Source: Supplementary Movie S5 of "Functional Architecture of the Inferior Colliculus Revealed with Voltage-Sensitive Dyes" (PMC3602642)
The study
The authors image voltage-sensitive dye signals in rodent brain slices of the inferior colliculus (IC), an auditory midbrain area, while electrically stimulating its main input, the lateral lemniscus, to map how activity is organised.

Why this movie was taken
It tests how the pattern of stimulation affects activity. A transverse slice, probably 150 µm thick from a P20 mouse, is stained with NK3630, whose absorbance follows membrane voltage; input fibres receive a train of shocks, probably at 40 Hz (the caption and text cite different figures, so this is unsure). Colour over the grey slice photograph marks depolarising signal above a display threshold; the bar at top runs yellow to red, though blue and green also appear, and signals below baseline are probably not shown. White and grey boxes mark two detector pixels; their traces are below (bar 100 ms), with a red marker for the current time. The camera took one frame per about 0.6 ms; movie frame spacing and spatial scale are not stated. Anatomical directions are not labelled.

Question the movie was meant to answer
Where in the slice does activity occur during the stimulus train, and does its location, extent or timing relative to the shocks change over the train?

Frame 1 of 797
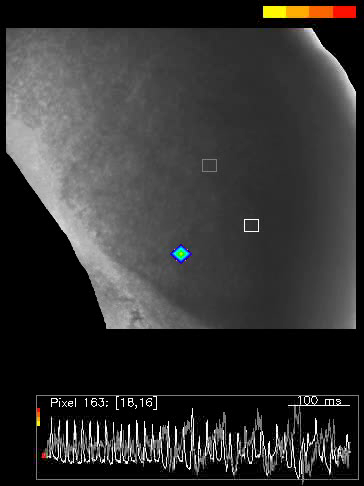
The inferior colliculus gathers ascending auditory input through the lateral lemniscus, whose excitatory and inhibitory axons synapse on its neurons. Local axons and commissural fibres then spread activity further, while GABAergic and glycinergic inhibition normally limits how far and how long it travels. NK3630 sits in the membranes of all these cells, so each detector pixel sums small voltage changes from many axons, dendrites and somata rather than reporting single-cell spikes. The shock train asks whether this network simply follows each lemniscal volley or changes its response as synapses depress or facilitate, inhibition weakens and recurrent excitation builds.

At this moment the slice is essentially at rest: the time marker sits at the start of the traces, before the first sharp peak, and neither marked site shows suprathreshold depolarisation. The one signal is about a pixel wide and isolated, so it is probably baseline noise, though small spontaneous activity is possible. The full traces already preview a regular early response at the white-box site, with peaks roughly 12–13 ms apart by the scale bar (nearer 80 than 40 Hz), giving way later to irregular, larger swings, especially at the grey-box site. Where that activity spreads remains to be seen.

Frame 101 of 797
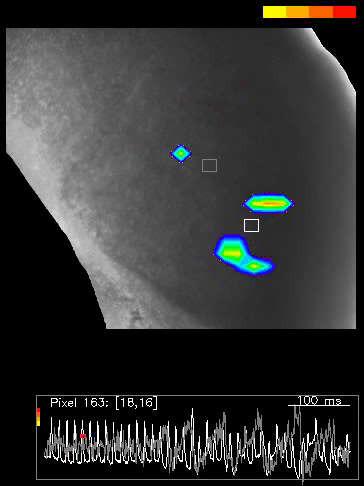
The collicular network is following the lemniscal shocks with a narrow wave that crosses part of the slice after every peak. By the scale bar about 62 ms have passed, and the white-box site has produced five similar, brief peaks without clear growth or decline. Such steady following suggests reliable fibre firing and little net depression so far, though the dye cannot separate axonal volleys from synaptic potentials, and some pickup of the shock is possible.

The first cycle already shows the whole path. Depolarisation starts in a single detector element at the white box and within about 1 ms splits into two patches. The one heading away from the grey box fades in 2–3 ms. The other strengthens, passes beside the grey box at about 3–4 ms and is gone by 8–10 ms, before the next peak. The same sequence repeats in the following cycles, and now, about 1 ms after the fifth peak, the two patches again flank the white box. An orderly shift like this is hard to get from pickup alone, so it probably reflects volleys in lemniscal axons and the synaptic responses along them. Each wave occupies only a few per cent of the slice, perhaps because inhibition limits its spread; isolated spots may be noise.

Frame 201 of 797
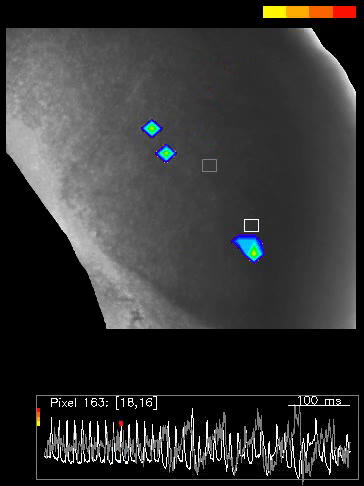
The colliculus keeps relaying each lemniscal volley as a brief, moving band of depolarisation. The white-box site has reached its tenth peak, about 124 ms into the recording, with spacing almost unchanged at 12.6 ms and little change in height, so transmission there still shows little net depression or facilitation.

Within each cycle the signal appears beside the white box at the peak. About 2 ms later it is stronger and lies to one side of the line between the two sites; by about 4 ms it is beside and beyond the grey box, by 6–7 ms farther still and weaker, and by about 8–10 ms gone. It covers somewhat more than the distance between the boxes in about 5 ms, along the same path as in the first five cycles. A second, shorter branch leaves the white box in the opposite direction and fades within 2–3 ms.

A delay of several milliseconds suggests slow axons or synaptic relay, but without a spatial scale these cannot be separated. The unchanging path suggests that fixed fibres or connections guide the wave. It mostly bypasses the grey box, and inhibition may help keep it narrow. The scattered single spots may be noise.

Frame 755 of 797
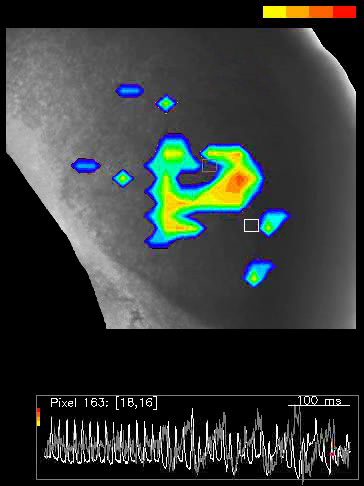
The collicular network has gone from following each shock with a narrow band to adding repeated, slower bursts that sweep across much of the slice. The narrow wave holds until about 205 ms. From about 225 ms depolarisation lingers between the boxes for some 12 ms, and near 246 ms tissue on the far side of the grey box, opposite the early band, is weakly active for the first time. Three large bursts then reach that side near 301, 361 and 419 ms, about 55–60 ms apart, covering up to 15–26% of the slice against 3–5% per early volley. They grow out of the usual response near the boxes, pass the grey box and move toward the paler tissue edge. A fourth is now starting as a hooked region around the grey box.

The white-box site has not stopped following: its peaks still fall on the early 12.6 ms beat but vary in height, with deeper troughs. Between bursts, weaker bands still run along parts of the old path. Lemniscal drive therefore probably continues, and what changes is how far the network carries it.

Probably recurrent excitation builds as inhibition weakens or extracellular potassium rises. Slow NMDA receptors are one candidate, because they increase summation of input trains in some collicular neurons (PMC10168349). The grey-box trace peaked just before this moment, so the gap there probably marks recovering or inhibited cells.

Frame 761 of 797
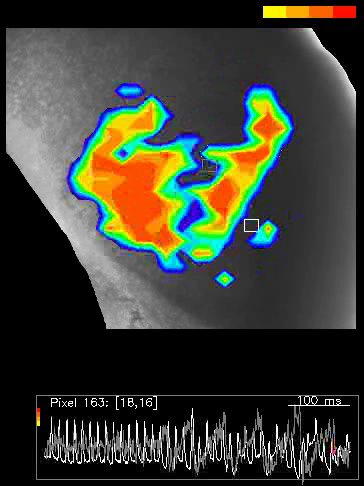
The late burst spreads quickly into the side of the colliculus opposite the early band, repeating the route of the earlier bursts. Within about 4 ms both ends of the hook strengthen, while the bridge between them drops below threshold and then partly refills. One flank advances away from the grey box and swells about ninefold near the paler tissue edge; nearly all of this area was also active in earlier bursts but not during the early narrow waves. The other flank extends a limb past the grey box, largely over tissue that the early band also crossed. Suprathreshold signal now covers about 27% of the slice. An outward front fits this better than a wave circling the grey-box site.

Expansion this fast fits axonal conduction and fast excitatory synapses, probably glutamatergic, linking cells already near threshold. Potassium buildup or slow NMDA currents could prime them but are too slow to carry the front. The weak centre may be recovering or inhibited after firing earlier.

The white-box site stays below threshold, but its trace made a small peak on the usual beat about 5 ms before this moment, as the burst began. The latest lemniscal volley may therefore have triggered the burst, with recurrent excitation probably carrying it beyond the direct path.

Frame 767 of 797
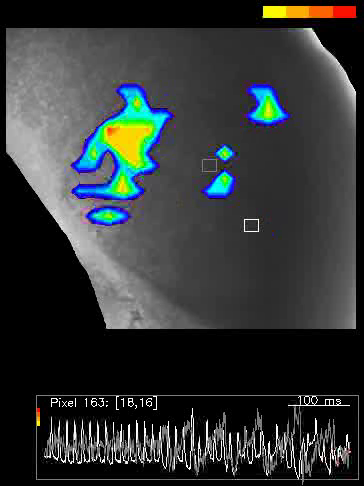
The burst passes its peak and the colliculus repolarises over a few milliseconds. The large outer flank first fills in and joins the limb past the grey box through a strong bridge on the white-box side, so recruitment continued for about 1 ms after my last note. The bridge and most of the limb then drop out, followed by the outer flank, which shrinks and weakens. The grey-box centre and its neighbours recover ahead of much of the outer flank, which partly fits recovery following the order of recruitment rather than one global switch-off.

Spike repolarisation and brief glutamatergic currents ending could produce this speed, with synaptic GABA, potassium conductances or transmitter depletion probably stopping reignition. Slow potassium buildup or NMDA current alone would not fall so fast. The bridge disappears almost within one frame, partly because the display threshold sharpens a graded decline. Below-threshold tissue may still be depolarised, so these frames cannot separate recovery from active inhibition.

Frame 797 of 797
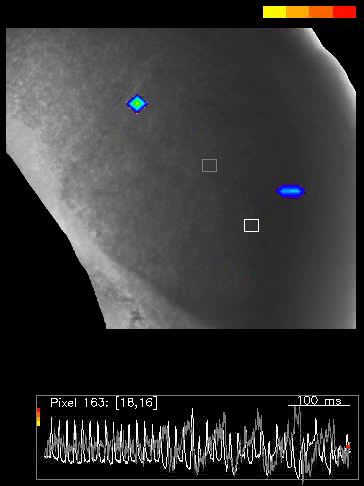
The collicular network repolarises after the burst but still answers at the usual beat with small, brief activations. Within about 3 ms the large flank has almost vanished. About 4 ms into this interval the white-box trace makes a very small peak on the beat, and weak patches appear beside the white box and far beyond the grey box. Over the next 5 ms the far patch becomes a small, stronger focus, while a faint patch follows the start of the early band's path. About 12 ms after my last note a moderate cluster forms between the far focus and the grey box, then is mostly gone in little over 1 ms.

The white-box site makes a last peak about 16 ms into this interval, one beat after the small one. It is about two-thirds as tall as the early peaks and stays below the display threshold. A small patch then appears beside the site, as after the early volleys, but no band follows before the recording ends. Lemniscal drive therefore probably continues while the tissue responds poorly. GABAergic inhibition, potassium conductances and depleted transmitter could each keep the response small; a weaker lemniscal volley would also do so. The two remaining spots may be noise. The recording ends too soon to tell true termination from another pause between bursts.

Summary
Lemniscal axons excite collicular neurons, local connections pass activity onward, and inhibition normally limits its spread. NK3630 reports the pooled membrane voltage of all these cells. For about the first 205 ms each white-box peak, 12.6 ms apart, launched a narrow depolarisation that passed beside the grey box in 3–4 ms and was gone by 8–10 ms, with little net depression or facilitation. Depolarisation then began to linger between the boxes. From about 300 ms large bursts swept past the grey box into tissue opposite the early band, reaching it near 301, 361, 419 and 473 ms. The last covered about 27% of the slice, shrank over a few milliseconds and left smaller activations until the recording ended near 494 ms. The white-box beat continued throughout with variable height. Recurrent excitation overcoming weakened inhibition probably drove the change, but neither was measured.

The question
Activity began as a small patch at the white box that travelled along one fixed narrow path after every volley (first seen in frames 17–33, still so around frame 201), covering 3–5% of the slice at most. Later, wide bursts were added (frames 469–491, 569–585, 651–685 and 753–769), covering 15–27% and reaching the side of the grey box opposite the early band. Timing changed in one respect: bursts reach that side every 55–60 ms, while white-box peaks keep the early beat. So location and extent clearly change over the train, and the input rhythm probably does not. Without shock times or a confirmed rate, it remains unproven that the beat is the shocks (12.6 ms would be about 79 Hz) and that each burst needs a volley.

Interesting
First, bursts recur every four to five beats but not at a whole number of them. The network may integrate several volleys, then need time to recover, with a rhythm partly its own. I am fairly sure of the rhythm and unsure of the cause. Varying shock rate, or stopping the train midway, would show whether the period is intrinsic; blocking NMDA receptors would test slow integration.

Second, the large bursts spread into the same territory, which the early volleys almost never reached. This could mean that inhibition gates a fixed lateral connection and fails during the train. The paper's companion recordings fit this: active areas were much larger with the GABA-A blocker SR95531 than in normal solution. Confidence is moderate, because those recordings used a slower stimulus rhythm. Repeating this train with GABA-A receptors blocked from the start would test it; wide spread should then come with the first volleys.

Third, the small activations after the last burst begin at a weak white-box peak that falls on the beat. They are probably weak evoked responses rather than an echo, which suggests that the tissue is still driven but recovering. Confidence is moderate; recorded shock times and omitted shocks would decide.

